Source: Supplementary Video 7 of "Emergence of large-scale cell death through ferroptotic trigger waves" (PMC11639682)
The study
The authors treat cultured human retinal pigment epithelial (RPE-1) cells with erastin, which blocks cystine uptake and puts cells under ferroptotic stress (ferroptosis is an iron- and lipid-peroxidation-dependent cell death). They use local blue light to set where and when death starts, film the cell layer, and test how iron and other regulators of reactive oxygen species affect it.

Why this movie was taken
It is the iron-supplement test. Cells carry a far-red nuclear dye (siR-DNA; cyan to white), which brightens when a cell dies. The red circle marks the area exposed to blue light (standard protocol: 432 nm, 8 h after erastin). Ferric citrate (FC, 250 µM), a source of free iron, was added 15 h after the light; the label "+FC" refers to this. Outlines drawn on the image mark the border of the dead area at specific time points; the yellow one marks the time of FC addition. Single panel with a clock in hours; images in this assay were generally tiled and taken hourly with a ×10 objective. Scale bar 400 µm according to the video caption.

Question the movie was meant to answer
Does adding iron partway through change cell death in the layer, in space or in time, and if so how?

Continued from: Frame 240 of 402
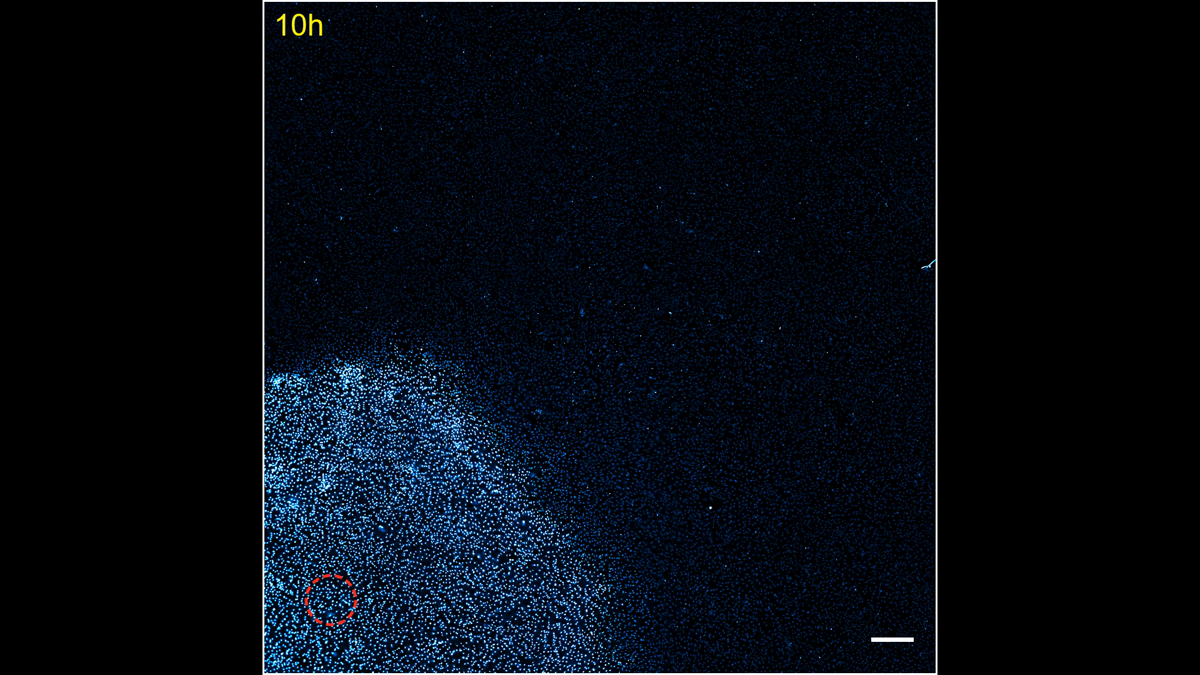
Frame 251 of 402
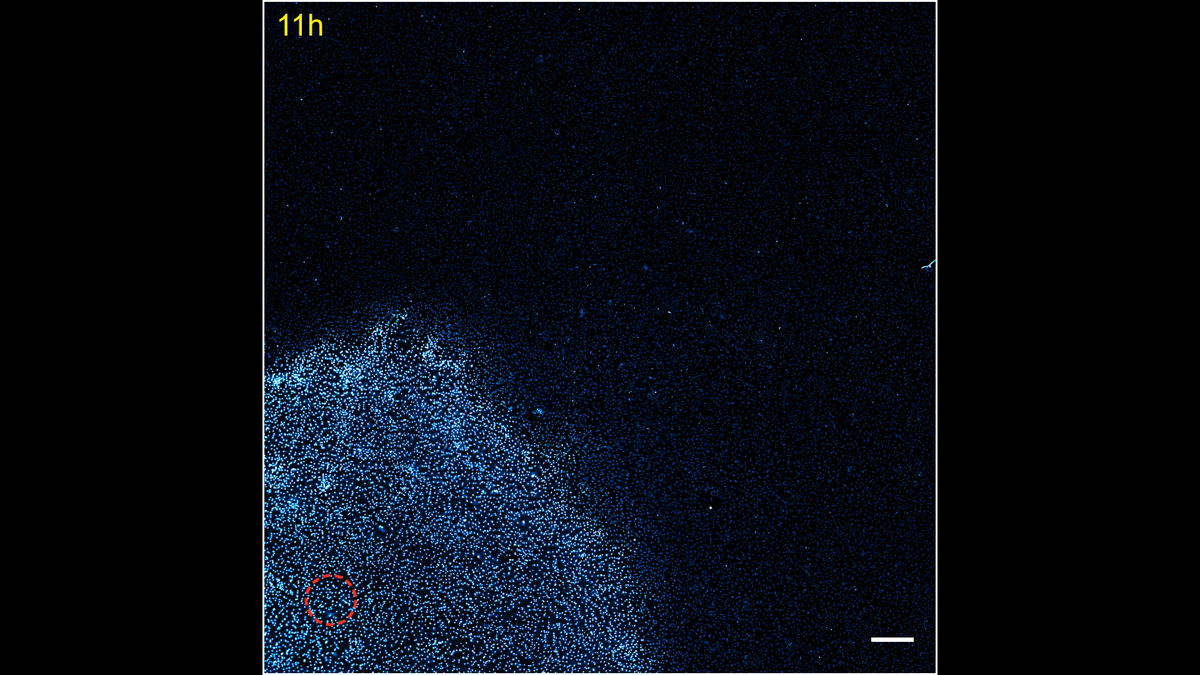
The death wave advances strongly again where it had slowed, so last hour's smaller step was local delay rather than the start of a stop. Between 10 h and 11 h, strong siR-DNA labelling advances roughly 300-450 µm at the central upper lobe, into cells that were only faintly labelled before. It also gains about 250-350 µm along most of the diagonal flank and beside the patch. This pace is still consistent with each group of dying cells renewing the oxidative signal for the next.

The upper front close to the near edge of the field lags, moving only about 65-180 µm over the last few hundred micrometres, so cells there probably tolerate more oxidation or pass the signal poorly; neither is measured.

Newly dead nuclei crowd into two narrow strands, with dimmer, sparser nuclei between them. The dying sheet may be tearing or contracting into strands, though uneven cell packing or delayed death in the gap could look similar. Distant cells remain mostly dim, still without added iron.

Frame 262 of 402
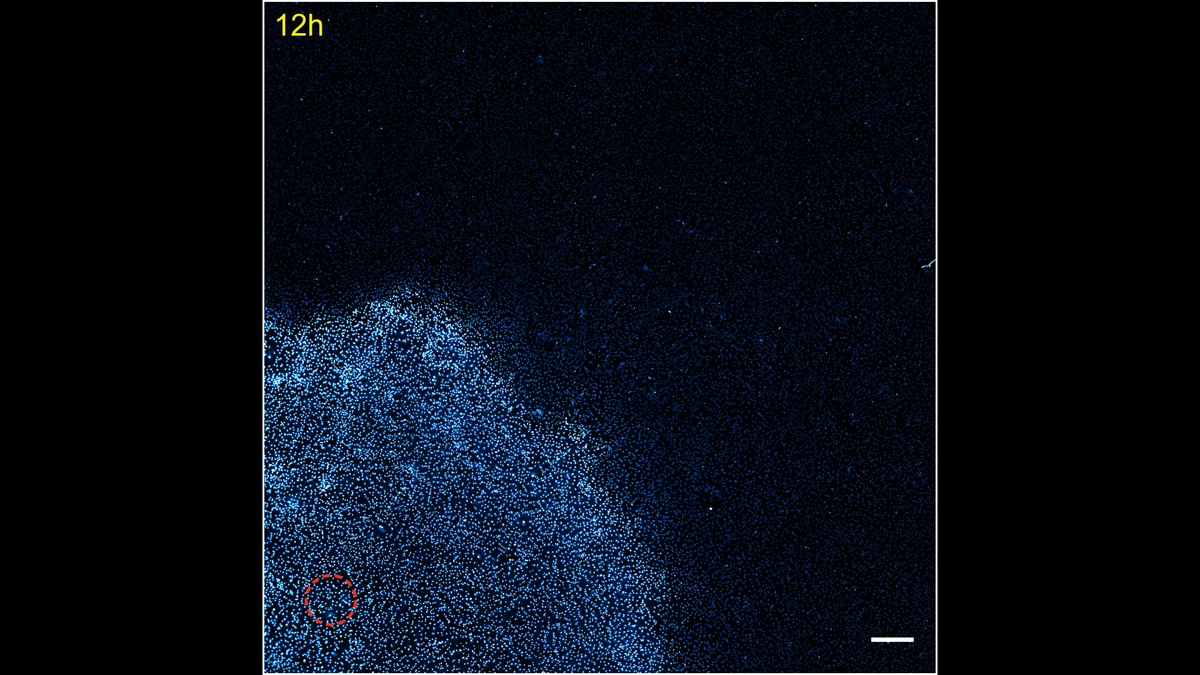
The death wave now takes cells that had been holding it back, so the lagging stretch was delayed rather than resistant. Between 11 h and 12 h, strong siR-DNA labelling jumps roughly 330-530 µm in the strip nearest the field edge on the upper side, where it had slowed for the previous hour. The foremost central tip gains about 200-250 µm, and most of the flanks about 200-400. Leaders and laggards thus trade places, as expected if the relay pauses until enough oxidative signal builds up to push tougher cells over threshold.

The gap between the two bright strands has largely filled with strongly labelled nuclei, so late death explains it better than tearing of the sheet. Crowded clusters from the earlier edge remain in place behind the new front, possibly marking where dying cells contracted.

A new lobe on the diagonal flank leaves a notch of dim nuclei beside it. Distant cells remain mostly dim, and iron is still to come.

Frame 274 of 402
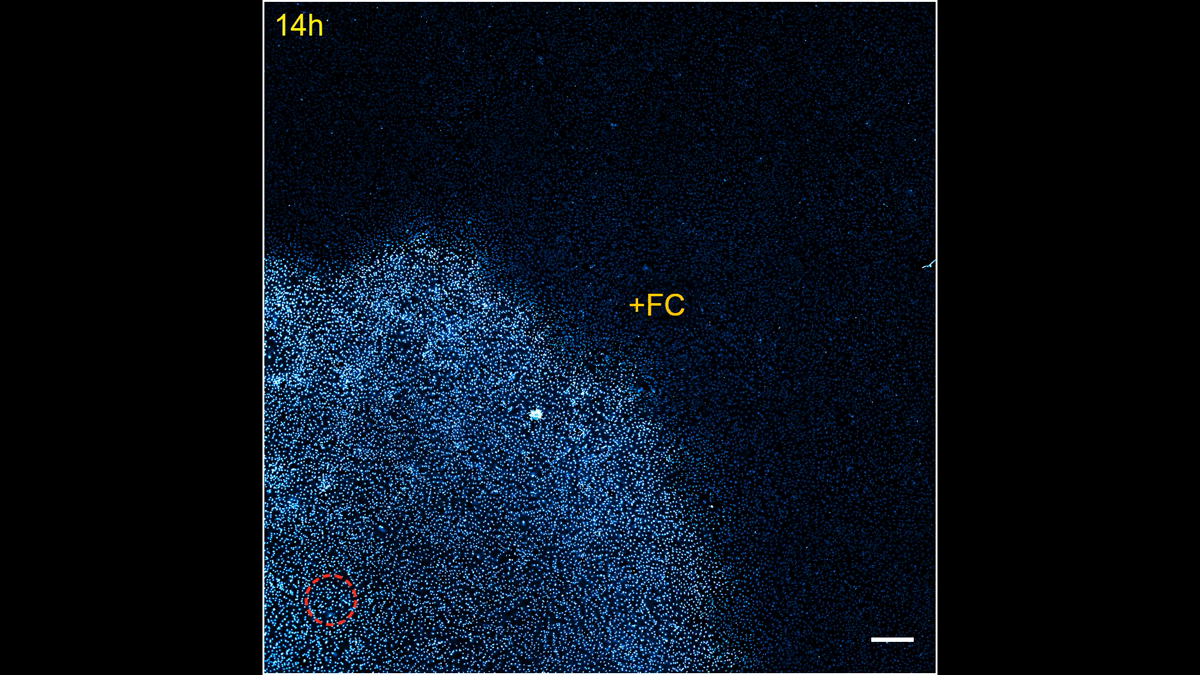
The death wave keeps relaying through untargeted cells at its established pace, so ferric citrate meets a front that is still active. Between 12 h and 14 h, strong siR-DNA labelling advances roughly 500-600 µm above the patch and 500-650 µm beside it, about 250-325 µm per hour. The leading cells are now about 3.5-4 mm from the light, further evidence that the signal is renewed along the way.

The diagonal notch still holds dim nuclei at 13 h but fills by 14 h, again showing delay rather than protection. A faint clump there, roughly 100 µm wide, brightens sharply as the front reaches it and stays bright, probably a pile of cells dying together.

"+FC" appears at 14 h, whereas addition is given as 15 h after light, so a clock offset or early labelling is possible. This advance is best kept as the pre-iron baseline. Distant nuclei remain mostly dim, with no layer-wide death yet.

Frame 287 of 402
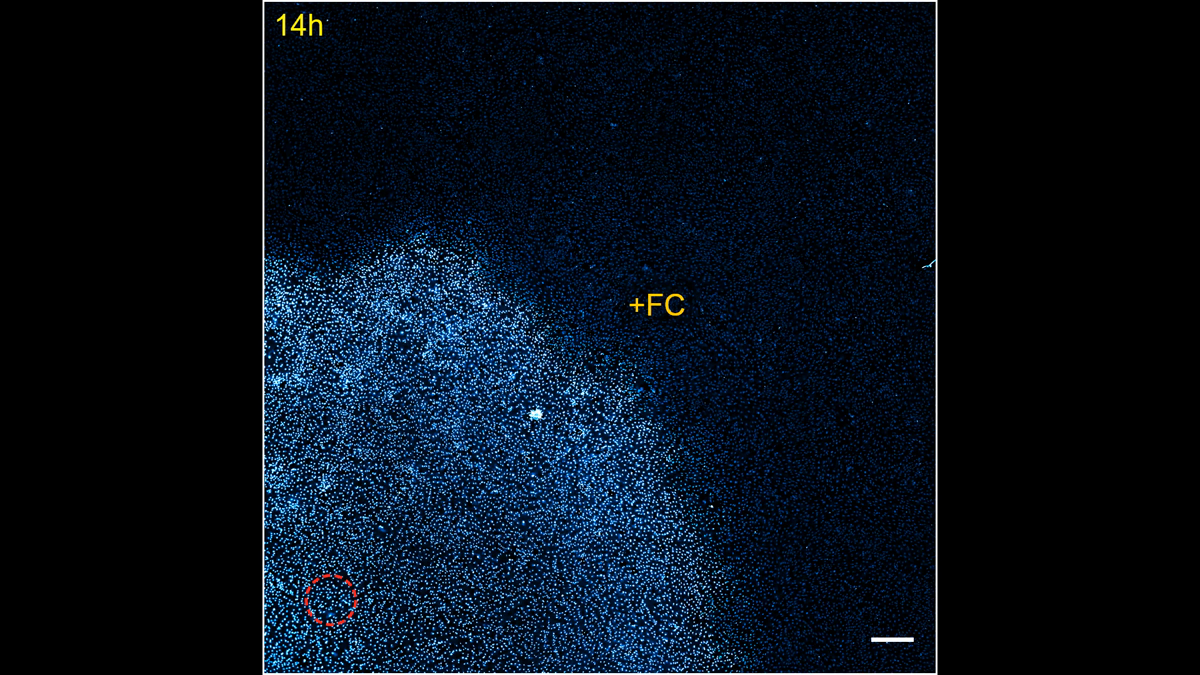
The cell layer has not changed, and no biological time has passed: the clock stays at 14 h, and the same nuclei on both sides of the front keep the same siR-DNA signal. The front's stillness is therefore not a pause in the wave, and the lack of extra death says nothing about how cells respond to ferric citrate.

The held image does show which cells can answer the iron question. Those behind the front are already dead, so only the dim, still intact cells ahead of it can respond. Ferric citrate goes into the shared medium, so iron should reach all of them rather than just those at the border. If it mainly strengthens the relay between neighbours, the front should stay ordered but outrun its earlier 250-375 µm per hour. If it pushes sensitised cells over threshold by themselves, distant nuclei should brighten without waiting for the front.

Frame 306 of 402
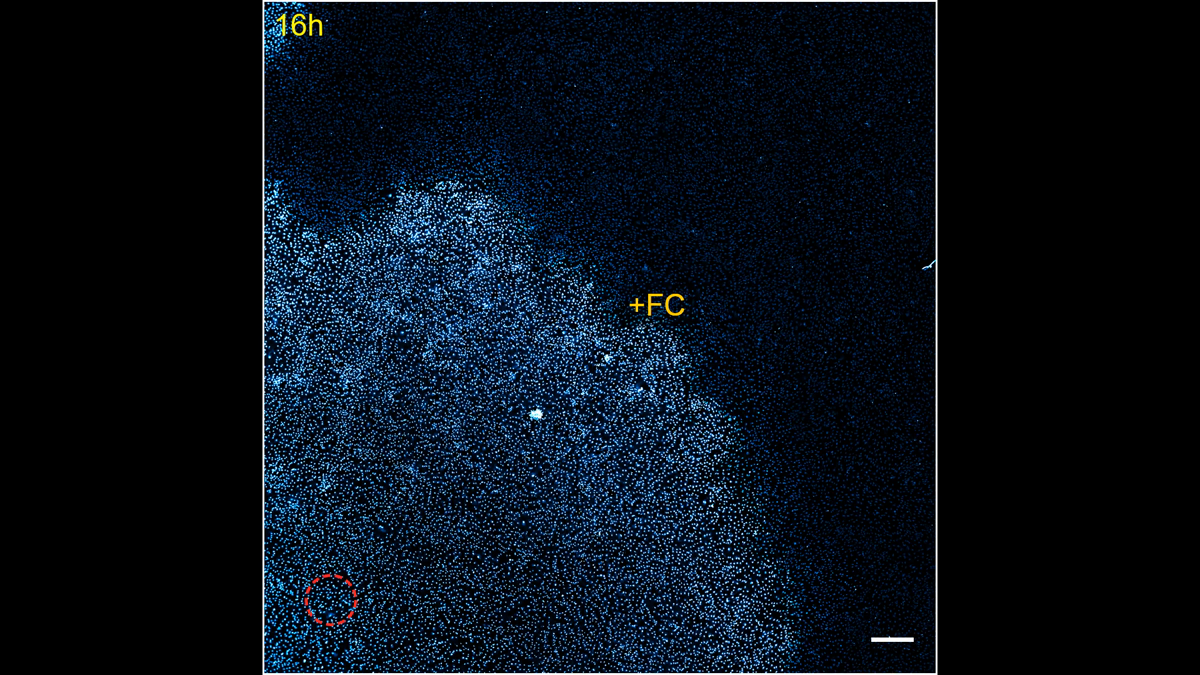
A second site of death opens far ahead of the main wave. At 16 h, strongly siR-DNA-labelled nuclei fill a patch roughly 0.4 by 0.6 mm at the far corner of the field, about 0.8 mm beyond the nearest front, with dim nuclei still between them; the patch was absent at 15 h. Ferric citrate may have pushed an especially oxidised group over threshold. Because the patch touches the field edge, it could equally be a wave arriving from outside, started elsewhere or carried around the visible layer.

The main wave stays ordered and has not yet sped up. It gains only about 200 µm at 15 h and about 270 µm at 16 h along most of its border, at or slightly below the pre-iron pace, so iron has not yet visibly strengthened the relay. Most distant nuclei also remain dim, so there is no layer-wide death.

Dead and living nuclei alike lose signal here: dead ones drop about 10% at 15 h and 20% by 16 h, and the whole layer sits slightly displaced at 15 h. Handling of the dish and dilution of the dye as ferric citrate went in would explain both, and the loss could hide faint early changes. Cells probably also need time to make the new iron redox-active.

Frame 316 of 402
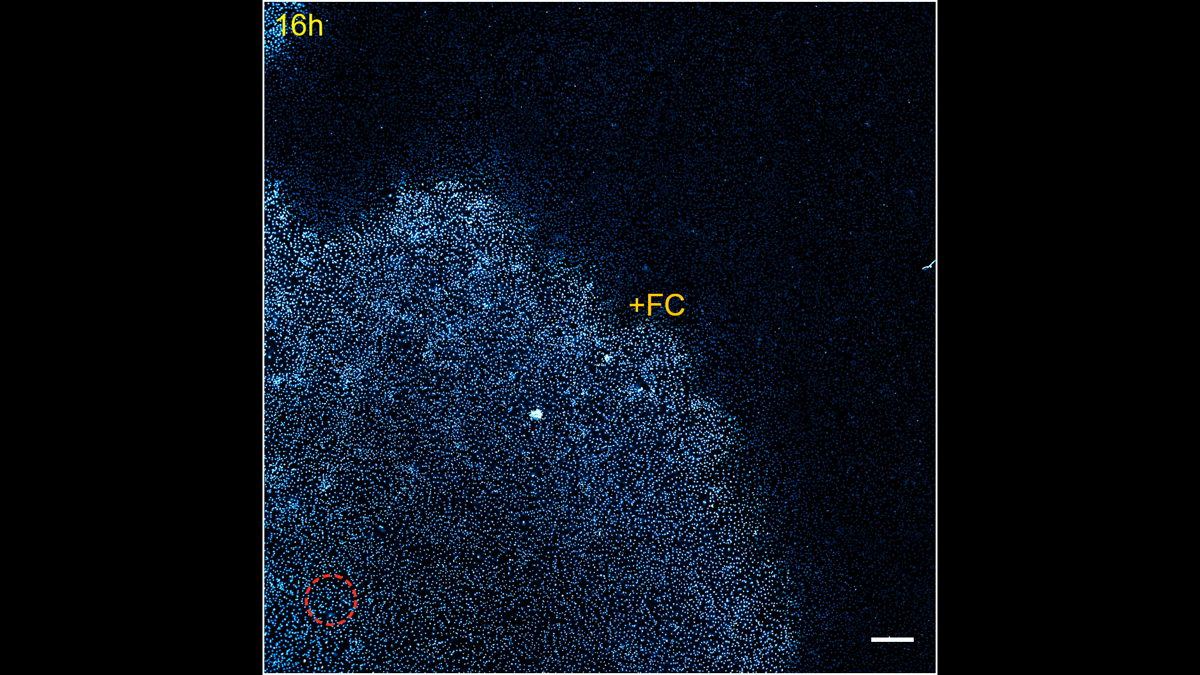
The cell layer has not changed, and no biological time has passed: the clock stays at 16 h, and nuclei behind the front, ahead of it and in the far-corner patch keep the same siR-DNA signal. The still front therefore does not mean the wave has stopped, and the unchanged corner patch does not mean death there stays contained.

The held image does fix the state of the layer an hour or two after ferric citrate: one ordered main front, a separate dead patch at the field edge, and a large population of dim cells that have had access to the added iron without visibly dying. Iron in the medium has thus not been enough, so far, to kill stressed cells everywhere at once. Whether those cells are quietly accumulating redox-active iron and lipid peroxides cannot be read from a nuclear death signal.

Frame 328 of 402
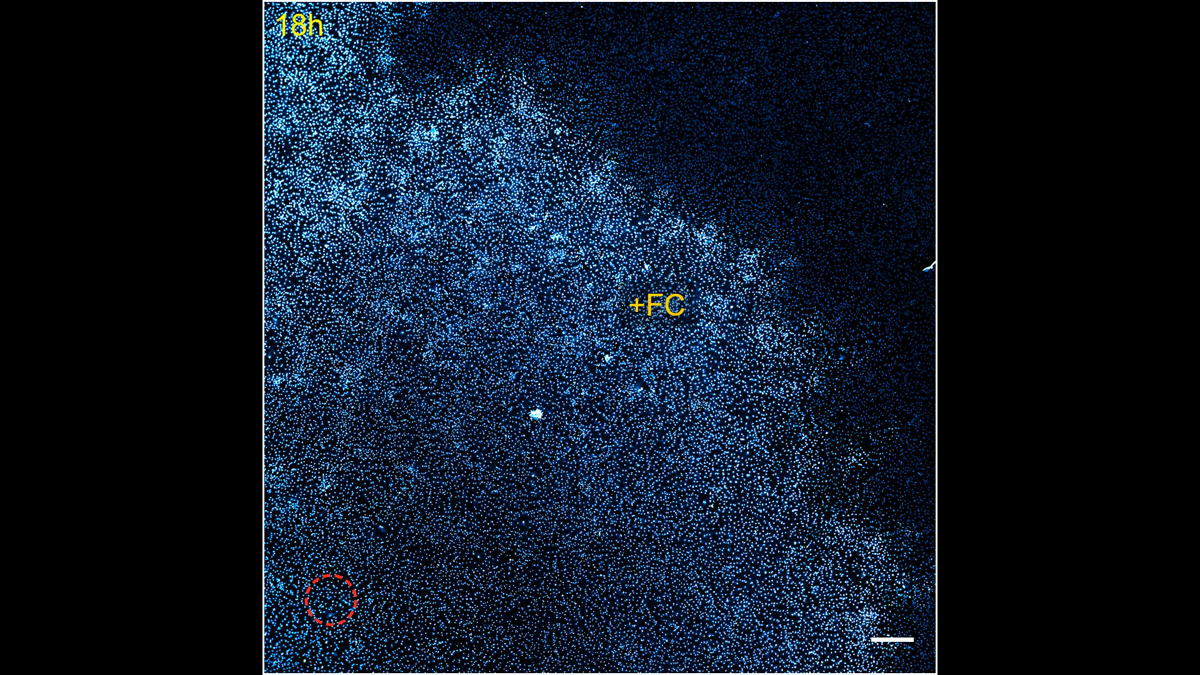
The death wave has sped up while staying a wave, as expected if added iron strengthens the relay. Between 16 h and 18 h, strong siR-DNA labelling advances about 0.9-1.2 mm along most of the front, or 450-600 µm per hour against 250-375 before ferric citrate. Both hours are fast and the whole front takes part, unlike the earlier local lurches, so the unchanged pace at 16 h was probably a lag before the iron became effective. More redox-active iron probably amplifies lipid peroxidation, so each cell crosses threshold and passes the oxidative signal sooner. This movie has no untreated comparison, but in the study's separate recording without added iron (Supplementary Video 2) the front gains only about 270-410 µm per hour at 16-18 h.

Distant nuclei still stay dim until the front comes near, so iron has not made death spontaneous or synchronous. The corner patch also widens as a front, and by 18 h it has merged with the main wave as the cells between them died. A pale notch remains on the far flank, so cells still differ in delay.

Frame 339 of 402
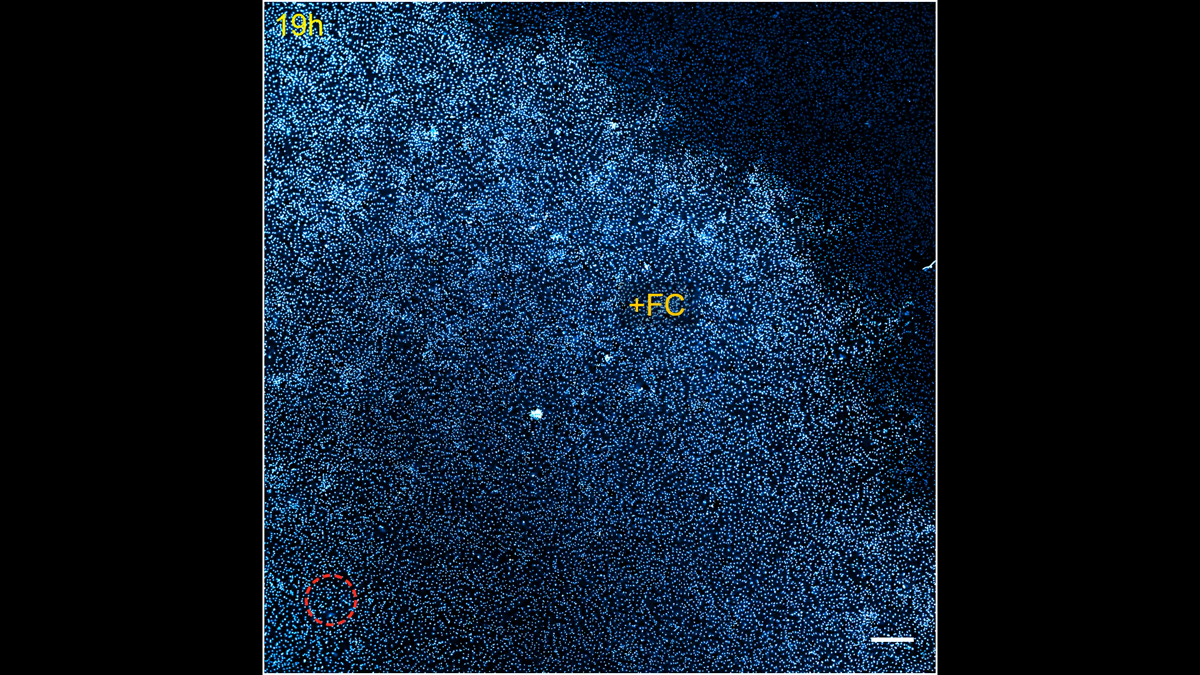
The death wave holds its faster pace for a third hour, making a lasting effect of iron on the relay more convincing than a brief local surge. Between 18 h and 19 h, strong siR-DNA labelling advances roughly 400-700 µm along most of the diagonal front, close to the previous rate. Added iron probably shortens the time each stressed cell takes to reach runaway lipid peroxidation and pass on the signal.

Cells that had lagged now die too: dim nuclei in the inlet between the main wave and the former corner patch become strongly labelled, and most of the pale flank notch fills. A darker pocket remains beside that flank, while scattered bright nuclei reach ahead near the field edge, so sensitivity still varies under shared iron exposure.

The cells farthest ahead keep mostly dim nuclei. Several hours of ferric citrate have therefore made neighbour-to-neighbour spread faster without causing death everywhere at once.

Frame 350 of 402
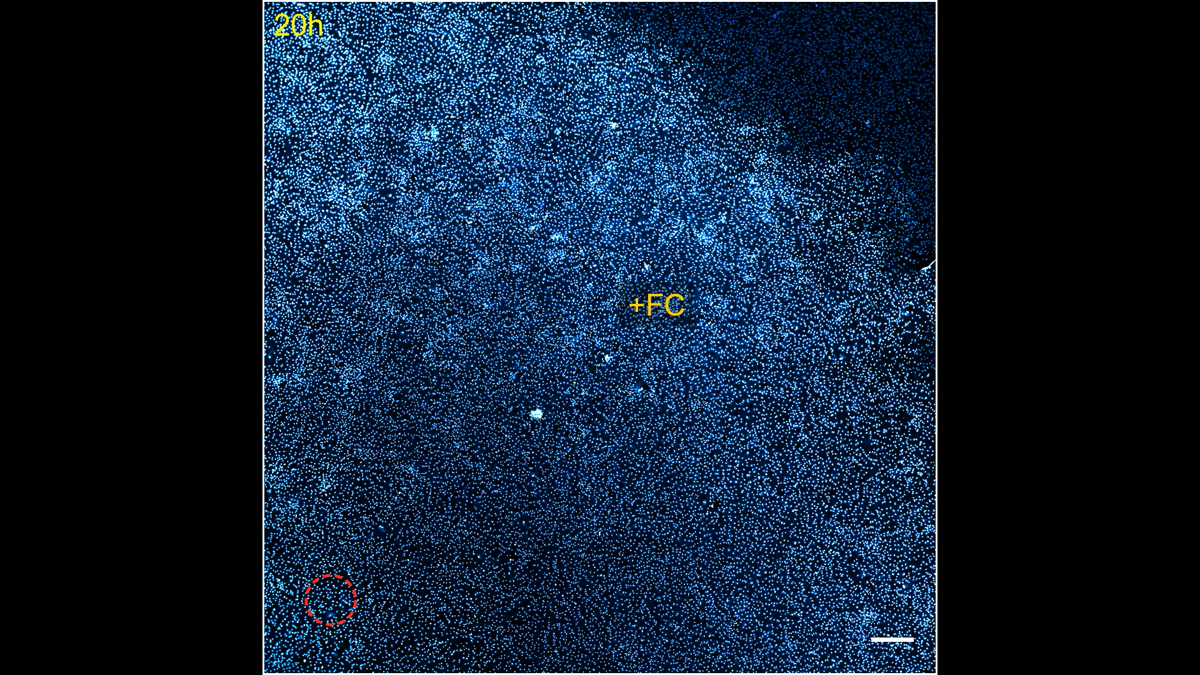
The wave is still fast four to six hours after ferric citrate, which further supports a lasting effect of iron on the relay. Between 19 h and 20 h, strong siR-DNA labelling advances roughly 400-750 µm along most of the diagonal front, against 250-375 µm per hour before iron. Cells with more redox-active iron probably need less extra oxidative signal from dying neighbours to enter runaway lipid peroxidation.

The largest gain, up to about 900 µm, is on the far flank, where the dark pocket fills and death reaches the field edge. Cells there lay between the main wave and scattered dead cells ahead of it, so they were probably stressed from more than one side, and this local figure may overstate the speed of a single front.

The remaining cells, now confined to the corner opposite the light, have not died, but they are no longer quite as dim: their siR-DNA signal is about twice its 16 h level right across the corner, roughly a third of that in dead nuclei. They may be starting to weaken together, yet the study's recording without added iron (Supplementary Video 2) shows a similar late, even rise, so iron need not be its cause.

